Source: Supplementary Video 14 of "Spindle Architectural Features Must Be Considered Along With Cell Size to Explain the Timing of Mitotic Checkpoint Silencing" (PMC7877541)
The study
The authors made tetraploid (4N) clones from human DLD-1 colorectal cancer cells by blocking cytokinesis with dihydrocytochalasin B and growing up single cells. They compare cell size, spindle shape and the timing of mitosis between the clones and the parental cells.

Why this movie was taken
It is the example for one 4N clone, called L1, in a set of matching movies of the parental line and four clones. No drug is mentioned for this movie. Live phase contrast, 20X objective, single panel, no fluorescent marker, so no colour reports a molecule. One frame every 3 min; the printed clock runs from -54 to 111 min, with 0 min set by the authors at cell rounding. Playback 10 fps. Scale bar 25 µm. The yellow arrowhead in the opening frame marks the cell to follow; those in the closing frame mark the cells the authors assign as its daughters. Neighbouring cells are also in view.

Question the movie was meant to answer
How does the marked cell change in shape and appearance over time, and how long does it spend in mitosis?

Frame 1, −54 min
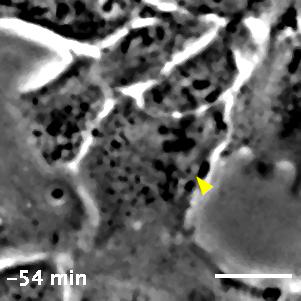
The marked cell is a tetraploid DLD-1 colorectal cancer cell, still spread and attached within an epithelial sheet 54 minutes before the authors' rounding point. It forms an irregular polygon, very roughly 40 µm across, meeting neighbours along most of its bright phase borders; its lower right flank faces a smooth, granule-free area that is probably bare ground rather than a cell. It has no rounded outline or condensed chromosomes that I can make out. By the authors' clock it is probably in late G2, though phase contrast alone cannot stage it. The dense bodies scattered through its cytoplasm are probably lipid droplets, lysosomes or other organelles; some of the larger ones could be nucleoli, but the nuclear edge is not clear enough to say.

In other cells, mitotic entry driven by Cdk1–cyclin B disassembles focal adhesions (PMC9106588), while a contractile actomyosin cortex and osmotic pressure round the cell up. This makes room for the spindle. The spindle checkpoint delays anaphase until the kinetochores are attached; then the chromatids separate and an actomyosin ring cleaves the cell.

This L1 clone carries about twice the parental chromosome load. Extra centrosomes cannot be assumed: in earlier work, most DLD-1 cells made tetraploid this way had lost them within 12 days (PMC7250578). The movie therefore asks whether one such cell can round, align its chromosomes and divide, and how long that takes. Nothing here yet bears on spindle polarity.

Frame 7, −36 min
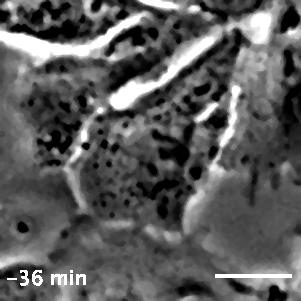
The marked cell is still in its attached, pre-rounding state. It keeps its polygonal outline and granular cytoplasm, with no smooth circular edge or chromosome plate, so nothing yet shows mitotic entry; that fits a clock still 36 minutes before rounding. Its dense bodies shift and regroup from frame to frame, some staying clumped toward one side, as expected of organelles carried on an interphase-like cytoskeleton.

What changes is how the cells fit together. The marked cell's lower margin, almost invisible before, gradually gains a broken bright edge, while its lower left corner draws inward. This probably reflects a growing height step against the flat neighbour below, from slight thickening of the marked cell, thinning of the neighbour, or both. Along its upper side, much of the curved border with the adjoining granular cell fades, leaving a short segment. The two cells probably overlap or match in height there; lost contrast alone does not show fusion. Neighbouring borders remodel too, so this may be ordinary sheet motility rather than early rounding.

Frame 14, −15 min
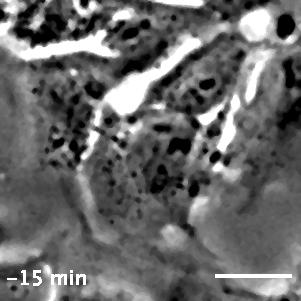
The marked cell has not rounded 15 minutes before the authors' zero, but its contacts with its upper neighbours are being rearranged. From about −24 min, the bright wedge at its upper left corner swells. The adjoining cells are probably drawing apart there and opening a fluid-filled cleft, although phase halo exaggerates its width. Over the same period, the faded border with the granular cell above returns as a broken bright line along a convex upper margin. The two cells therefore stayed separate, and the earlier fading reflected overlap or matched height rather than fusion.

The bright lower margin seen at −36 min has largely faded again, leaving a lump near the right corner, so it was not steady thickening before mitosis. The lower left corner is now smoother and more curved. This could be the first loosening of adhesion, but neighbours are remodelling too. The dense bodies gather into fewer, larger clumps in the cell's centre and right side; no condensed chromosomes or loss of the nucleus can be identified.

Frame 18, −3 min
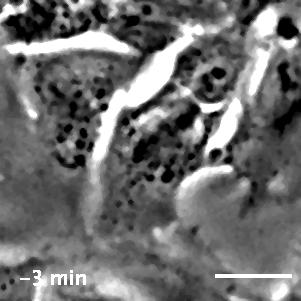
The marked cell is now probably starting to detach and round up, from both flanks. At mid-height its left border draws inward by roughly 5 µm, and from −12 min the bright line there thickens into a band continuous with the cleft above. This lasting change differs from the earlier borders that came and went, and fits weakening adhesion plus cortical contraction that lifts the edge. The left neighbour's own movement may contribute.

Inside, granules crowd into the upper half around a darkening centre flanked by bright patches, suggesting that cytoplasm is thickening there while the lower part stays flat. A dark, elongated body in the smooth upper zone shrinks from −9 min and is lost by −3 min. It could be a nucleolus dissolving in prophase, or an organelle leaving focus; no chromosomes are resolved.

At the lower right, the cell's thin margin also creeps inward by about 5 µm, and by −3 min a rounded, bright-edged bay of smooth ground opens beside it. The bay has no granules, and its bright rim is the halo that thick cell edges cast outward, so it is probably bare substrate uncovered by the retreating cell rather than a neighbour bulging in.

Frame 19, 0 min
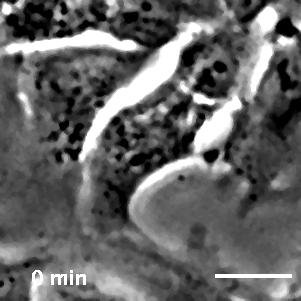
The marked cell is now drawing in toward rounding, most strongly on its lower right, where it gives up about 16 µm of ground in three minutes. Its new edge is a smooth concave arc between a narrow tail still attached at the lower left and its right corner. That shape fits contractile cortex pulling against a few remaining adhesions. The smooth ground left outside the arc merges with the clear area already there, without granules or any edge between them, so it is probably bare substrate; a neighbour or bleb pushing in is unlikely. A thick bright halo along the arc and dark cytoplasm just inside it suggest the cell is thickening there. The cleft on its upper right widens too.

Granules spread through the compacting upper body, and the bright patches break up, so the contents are being mixed or crowded. No chromosomes are resolved.

The left border bows outward by about 3 µm, so the retraction I described there did not continue. Zero therefore marks the onset of rounding; the cell is not yet round.

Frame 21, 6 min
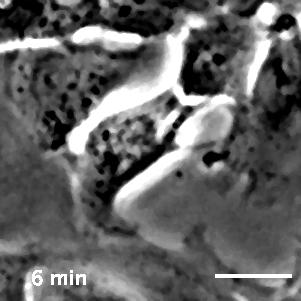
The marked cell keeps compacting, but more slowly and from several sides. After the abrupt 16 µm withdrawal, both ends of its lower right edge retreat only about 5 µm, and the concave arc straightens. A dark band just inside that edge broadens in each frame, which supports a thickening body under cortical tension. The lower left tail narrows but still holds, so the cell is a tapered wedge rather than a sphere, probably because adhesions remain there.

The border with the granular cell above sharpens into a continuous bright line, and the cleft at the upper left broadens, so neighbours are separating around it. At its right corner the bright cleft gains a smooth grey centre: a wider fluid gap, or perhaps a bleb.

Inside, the large dense bodies shift toward the edges and lower left, leaving a mottled central zone roughly 20 µm across under a clearer upper rim. This could be condensing chromatin or crowded organelles; no metaphase plate is visible.

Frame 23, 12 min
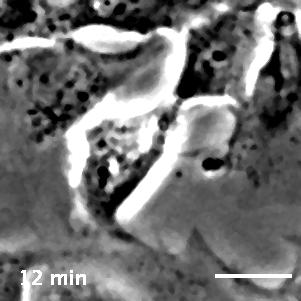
The marked cell goes on rounding, now mainly by lifting its left side. The bright band there, which ended near mid-cell, runs about 11 µm further toward the lower left tail by 12 min, starting as a separate patch at 9 min that then joins it. Adhesions along this flank are probably releasing in steps while the edge thickens. The tail still holds, so the cell remains a wedge.

At the right, the body pulls back several micrometres while a thin, beaded strand still reaches toward the upper right neighbour. This is probably a retraction fibre or a remnant of cell contact. The smooth grey area beside it widens as the body withdraws; it has no granules and is bright only along the facing cell edges, so it is probably a widening cell-free gap whose centre lies clear of the halos.

Inside, two bright patches strengthen and the mottled centre breaks into separate granules and pale streaks. This fits a thickening body, though vacuoles could look similar. Neither condensed chromosomes nor a metaphase plate can be identified.

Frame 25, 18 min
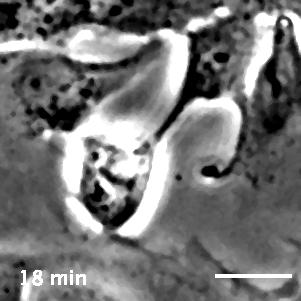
The marked cell changes from a slanted wedge into a compact, teardrop-shaped body, about 22 by 30 µm, as it frees its last broad attachments. Its upper right corner pulls in by roughly 10 µm, and its straight lower right edge bows outward, as expected when cortical tension and internal pressure dominate over adhesion. A bright band appears on the lower left tail at 15 min and thickens by 18 min, so the tail is being lifted and absorbed; a blunt tip remains. At the right corner, a tapered dark strand still links the cell to its upper right neighbour, probably a retraction fibre or the neighbour's own process.

The smooth gap beside it enlarges, and the fine dark seam that separated it from the clear area below fades. A thin tether crossing bare ground has probably broken or withdrawn, merging the two gaps.

Inside, separate dark bodies give way to a bar about 11 µm long by 18 min. It could be chromosomes starting to align, but a row of organelles would look similar, so metaphase is not established.

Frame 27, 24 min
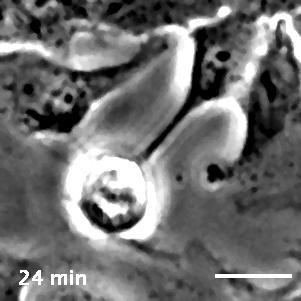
The marked cell finishes rounding. Its upper margin withdraws by about 7 µm while the lower end stays in place and its blunt tip smooths out, leaving a nearly circular body about 21 by 24 µm. Cortical tension now appears to dominate over adhesion, and a thick halo surrounds the cell, as expected of a tall, rounded body. By the authors' clock, rounding has taken about 24 minutes. A thin dark streak stays behind on the ground below the vanished tail, perhaps a retraction fibre or adhesion remnant, or a neighbour's edge.

The dark bar stays about 12 µm long through all three frames and ends up near the cell's centre, with bright zones on both sides and dense bodies pushed to the lower rim. That persistence makes aligning chromosomes likelier than a chance row of organelles: probably late prometaphase or an early metaphase plate. Its lumpy outline leaves complete alignment unproven.

The dark strand lengthens as its lower tip follows the retreating cell. It could be a stretched tether or the upper right neighbour's process growing in. The smooth zone above extends into the vacated space without granules or an advancing edge, so it is probably bare substrate, though a very thin lamella cannot be excluded.

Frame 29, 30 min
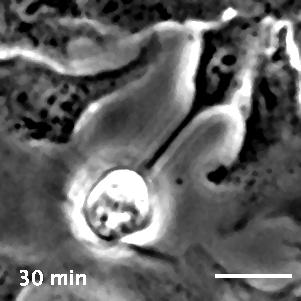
The marked cell stays rounded in mitosis and has not entered visible anaphase: I see no furrow, elongation or separating chromosome masses. Its body keeps nearly the same size, about 21 by 24 µm, but shifts roughly 3 µm away from the upper neighbours. A thin rim now outlines most of it, probably because few attachments still stretch its edge. By 30 min its lower right side flattens, making it egg-shaped. That side faces flat, open ground with no tall neighbour to press on it, so an uneven cortex or a last attachment near the dark streak is likelier.

Inside, the dark bar does not settle into a straight plate. It tilts and loses contrast at 27 min, then becomes a pale arch around a bright centre, while the thick crescent of dense bodies breaks into small spots. I therefore withdraw the leaning toward an early metaphase plate: chromosomes may still be congressing or the plate turning, but the bar may have been organelles. The clear upper zone enlarges, partly through lens-like brightening in a tall cell.

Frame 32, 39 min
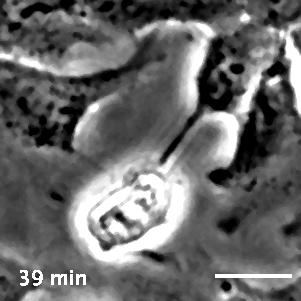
The marked cell has probably entered anaphase between 36 and 39 min. In that step the body stretches from about 27 by 19 to about 30 by 16 µm, after a slighter lengthening since 30 min. Its dark contents, which were one bar beside an almost clear zone, now form two groups: the bar nearer the lower left end, and a broken, curved group about 11 µm away in the formerly clear upper right part. A faint wisp already lay in that zone at 33 and 36 min, so separation may have begun slightly earlier, or a few chromosomes or organelles sat off the plate. Elongation roughly across the bar fits sister chromatids separating while the spindle lengthens, although organelles moving into the clear zone could contribute.

The bar's return as a dark band at 33 and 36 min, about 11 µm long, restores the metaphase-plate reading I withdrew at 30 min. If so, anaphase began roughly 36–39 min after rounding, consistent with a satisfied spindle checkpoint.

A small bleb now protrudes from the upper left side beside a shallow notch, and the lower right margin is slightly concave. The cortex may be starting to contract there, but no definite furrow has formed.

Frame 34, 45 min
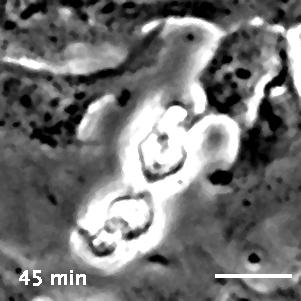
The marked cell completes furrow ingression between 39 and 42 min, pinching into two bodies of roughly similar size, about 15 by 20 and 21 by 14 µm. So fast a split fits contraction of an actomyosin ring across the elongated anaphase cell, and supports anaphase onset at 36–39 min. It also favours a functionally bipolar spindle; any extra centrosomes may have clustered or been lost.

By 45 min the pair spans about 53 µm, up from roughly 39 µm, partly because each daughter bulges at its outer end. The upper one extends a smooth bright lobe, and the lower one is pinched into a round part and an end lobe. These are probably polar blebs that release cortical pressure, though the lower constriction needs watching. The upper daughter advances toward its neighbours, obscuring the dark strand's lower end. Those neighbours also move: granules of the cells above enter the smooth space left by rounding, so they are starting to spread back over it.

Dark material is redistributed in both daughters, but reforming nuclei and equal chromosome sharing cannot be judged. No midbody is resolved, so abscission is unproven.

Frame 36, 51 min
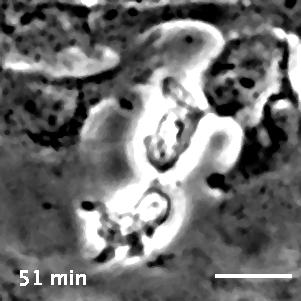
Both daughters are probably starting to reattach and spread, as falling Cdk1 activity generally lets adhesions reform and the cortex soften after mitosis. The lower daughter's end lobe loses its smooth outline by 48 min and puts out dark, blunt projections; by 51 min they reach outward at three places, like early cell feet. No third rounded body separates, so the constriction I flagged was probably transient blebbing, which argues against a three-way division.

The upper daughter also replaces its bright polar lobe with dark, irregular cytoplasm, then tapers toward its upper right neighbour, where a beaded strand may be a new process or the neighbour's.

The halves facing the cleavage plane stay rounded and bright, so spreading begins at the poles. These facing ends shift together by 3–5 µm and keep a narrow gap. A small peak on the lower daughter points into it, perhaps a bridge remnant, but no midbody or reforming nucleus is resolved.

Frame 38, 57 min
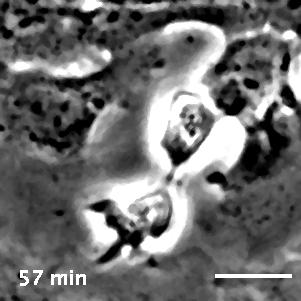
The daughters are probably still joined by a thin intercellular bridge, so the cell has cleaved but has not yet completed abscission. The peak I noted on the lower daughter becomes a small dark knot in the gap at 54 min. By 57 min the upper daughter tapers to a point that meets it through a strand about 1–2 µm wide. The knot shifts about 4–5 µm with the daughters while a similar speck beside it stays put, which favours a midbody over debris. In other cells, such bridges contain bundled microtubules and are cut later by ESCRT-III.

The lower daughter's two main projections keep nearly fixed tips while darkening into longer, continuous arms, and the edge between them draws inward. They probably anchor the cell rather than advance it. The upper daughter rounds off its polar extension and shortens by about 4–5 µm, so the spreading I inferred there was premature; blebbing probably continues. Reforming nuclei remain unresolved.

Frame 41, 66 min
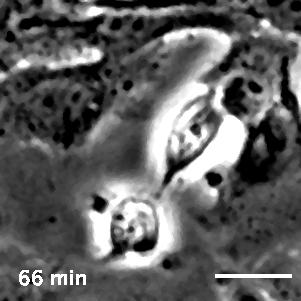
The daughters move apart while probably still joined by the intercellular bridge, and the lower one takes its early projections back. Its body shifts about 5 µm away from its sister, toward the arms, as they shorten, and by 66 min it is a compact oval about 15 by 18 µm. The lower left arm is now a stub. The other shrinks to a dark knob that stays where the tip was and looks cut off by 66 min, perhaps an adhesion remnant or an end on an unseen tether. So these arms were temporary anchors, and I called lasting spreading too early.

The upper daughter stretches into a spindle about 34 µm long including its tail, which lengthens toward its sister at each step. Its far end also extends, so bridge tension and polar adhesion probably both pull on it. The small knot at the tail tip moves about 6 µm with the lower daughter while the nearby speck stays put, strengthening the midbody reading. Faint contact there leaves abscission unproven. Dark spots inside both daughters could be nucleoli or organelles; no nuclear envelope is clear.

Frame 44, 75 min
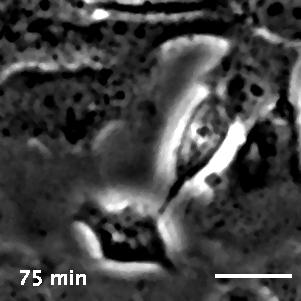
The lower daughter now spreads and reattaches for real. Its compact oval, about 15 by 18 µm at 66 min, becomes a flat, four-cornered cell about 35 µm across its longest diagonal by 75 min. The halo narrows and the bright interior turns dark and granular, so the body is probably thinning as adhesions pull the cortex outward, likely with actin-driven protrusion.

The knob at its upper left broadens outward from 69 min and is continuous with the body by 75 min, so it was probably the tip of a live process on a fine tether, not a severed remnant as I suggested. The dark body at its lower right is older: it is the streak left below the mother's tail, and it barely moves until the spreading edge reaches it by 72 min and forms a corner there. This fits a daughter respreading onto a retraction fibre or adhesion of the mother, as cultured cells do (PMC7614879), though a neighbour's edge is not excluded.

The upper daughter lags: it stays spindle-shaped, but its halo and interior dim, and its bright border with the upper right neighbour fades, fitting early flattening and renewed contact. Its tail lengthens about 6 µm to meet its sister's corner. The bridge probably persists, but no distinct midbody or nuclear envelope is resolved.

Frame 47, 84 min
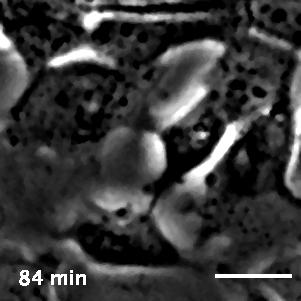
The upper daughter now catches up with its sister and spreads in earnest, mostly between 78 and 81 min. Its left side pushes out about 6–7 µm to form a new corner that reaches the granular neighbour and splits the long bright cleft into two gaps. Actin-driven protrusion and renewed adhesion probably drive this, although the neighbour may also have reached in. The cell's interior darkens and its border with the upper right neighbour becomes hard to trace, which fits a thinning body rejoining the sheet.

Its cytoplasm also fills much of the former tail, leaving only a short, narrow link to the lower daughter at 84 min. The sisters probably remain bridged, but contact between spreading edges would look similar, and no midbody is resolved.

The lower daughter keeps flattening: its side and lower halos weaken, and grey granular cytoplasm spreads beneath the upper bright edge. The central granules in both cells still cannot be identified as nucleoli or organelles.

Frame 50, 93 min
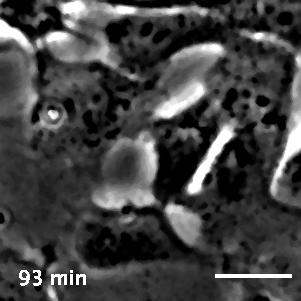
The daughters keep flattening back into the sheet, and the upper one makes new contacts on both flanks. At 84 min the bright cleft along its lower right side ran unbroken into the smooth pocket beside its sister. By 90 min a bridge of dark cytoplasm crosses it, leaving a separate bar and a pocket that shrinks to about 12 by 15 µm. The upper daughter's edge or the lower right neighbour's could have advanced, most likely by actin-driven spreading. The cleft's other end also closes toward the upper right neighbour, while contact with the granular neighbour widens from about 1–2 to 5 µm.

The upper daughter's left edge advances roughly 2–3 µm, and its cytoplasm fills more of its narrow end. The lower daughter moves little; its fainter lower halo fits further thinning.

The sisters still meet at a narrow junction, but a persistent bridge cannot be distinguished from ordinary contact, so abscission remains unproven. Neither nucleus is clearly outlined.

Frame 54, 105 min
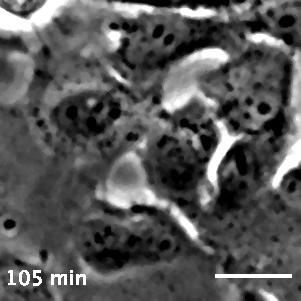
The upper daughter keeps spreading sideways into the sheet, and a continuous border now forms between the sisters. Its right edge pushes the lower end of the bright cleft outward by about 5–6 µm, while that end breaks up from 99 min as contact probably forms. Its left edge takes roughly 3 µm from the gap beside the granular neighbour. The pocket beside its sister narrows from about 9 to 3 µm, mostly by 99 min, so facing cell edges are closing it.

The narrow dark junction between the sisters greys, then becomes a bright seam by 102 min. This fits a lost or thinned bridge and favours abscission, but a bridge above or below the seam could be hidden.

A bright line also re-emerges along the upper right neighbour, so that border had faded through overlap or matched height.

Both interiors lighten into separate dark bodies, consistent with thinning. Some resemble the probable nucleoli in the granular neighbour's oval nucleus, but neither daughter nucleus has a clear outline.

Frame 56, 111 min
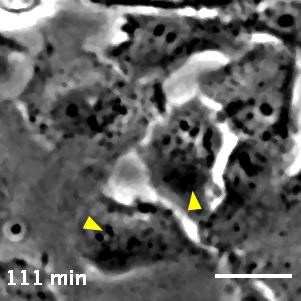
The two daughters have largely settled back into the sheet, and their borders are now remodelling like those of the interphase cells around them. The upper daughter gains a jagged bright seam, about 11 µm long, against the granular neighbour at 111 min. The contact I described there therefore joins two separate cells and may be partly peeling open. On its other flank, the cleft's broken lower end brightens again, so the contact I inferred there at 105 min was not stable. The seam between the sisters stays bright, which keeps abscission likely but unproven. The lower daughter barely changes, and neither nucleus is clearly outlined.

The authors' arrowheads mark the same two cells I followed. This tetraploid cell therefore took about 36–39 min from the onset of rounding to probable anaphase, and cleaved by about 42 min. A single two-way division favours functional bipolarity, but phase contrast cannot exclude clustered extra centrosomes or missegregated chromosomes.

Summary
A dividing epithelial cell releases its adhesions and rounds under cortical tension, aligns its chromosomes, separates them once the spindle checkpoint is satisfied, and cleaves with an actomyosin ring. This outline comes from other work, since no molecule is labelled here. The marked tetraploid cell stayed spread within its sheet until about −3 min, then withdrew abruptly on one side at 0. It was a tapered wedge at 6 min and nearly circular, about 21 by 24 µm, by 24 min. A dark bar, probably a metaphase plate, was visible intermittently from 18 to 36 min. At 39 min the cell had elongated, with two dark groups that fit anaphase, and by 42 min it had cleaved in two. The poles blebbed, and a thin bridge with a probable midbody linked the daughters through at least 66 min. The lower daughter flattened by 75 min, the upper mainly at 78–84 min. By 111 min both had largely rejoined the sheet, with a bright seam between them.

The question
The movie clearly answers the shape question: spread polygon (−54 min), wedge (6), sphere (24), elongated cell (39), two bodies (42–45), then two flattened daughters (75–111). It answers the timing question partly. Onset of rounding to probable anaphase took about 36–39 min, and to cleavage about 39–42 min, limited by the 3 min sampling. In the matching parental example the cell is still round at 33 min and cleaved by 36 min. Full mitotic duration is uncertain because I could not see nuclear envelope breakdown, and the nuclei reforming in the daughters were never outlined. Zero marks the start of rounding, which may not coincide with chromosome condensation. One cell per line cannot show whether this timing is typical of L1 or differs from the parental line.

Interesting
Rounding was slow and lopsided: about 16 µm of withdrawal in one frame, then stepwise release, with a tail held until 18 min. Adhesions may differ in strength around the cell. I am confident of the sequence, not the cause. Labelled paxillin and myosin with traction microscopy, compared with parental cells, would test this.

The space vacated above the cell stayed smooth and granule-free while it was round, probably bare substrate, and granular neighbours spread into it only from about 42 min, as the cell divided. Neighbours may lag behind the retreat, or something at mitotic exit may draw them back. I am confident of the timing of the granules, less so that no thin lamella came earlier. Mosaic membrane labels and Rac inhibition in the neighbours would help.

The lower daughter respread before its sister. One knob at the tip of its own withdrawn arm, and one dark streak left below the mother's tail since about 6 min, both became parts of its edge by 75 min. Retained tethers guide respreading in other cultured cells (PMC7614879) and may do so here. I am fairly sure both joined the cell, but unsure that they guided it. Imaging membrane, actin and active integrin, then laser-cutting single tethers, would test this; repeated divisions would show whether the sister delay recurs.

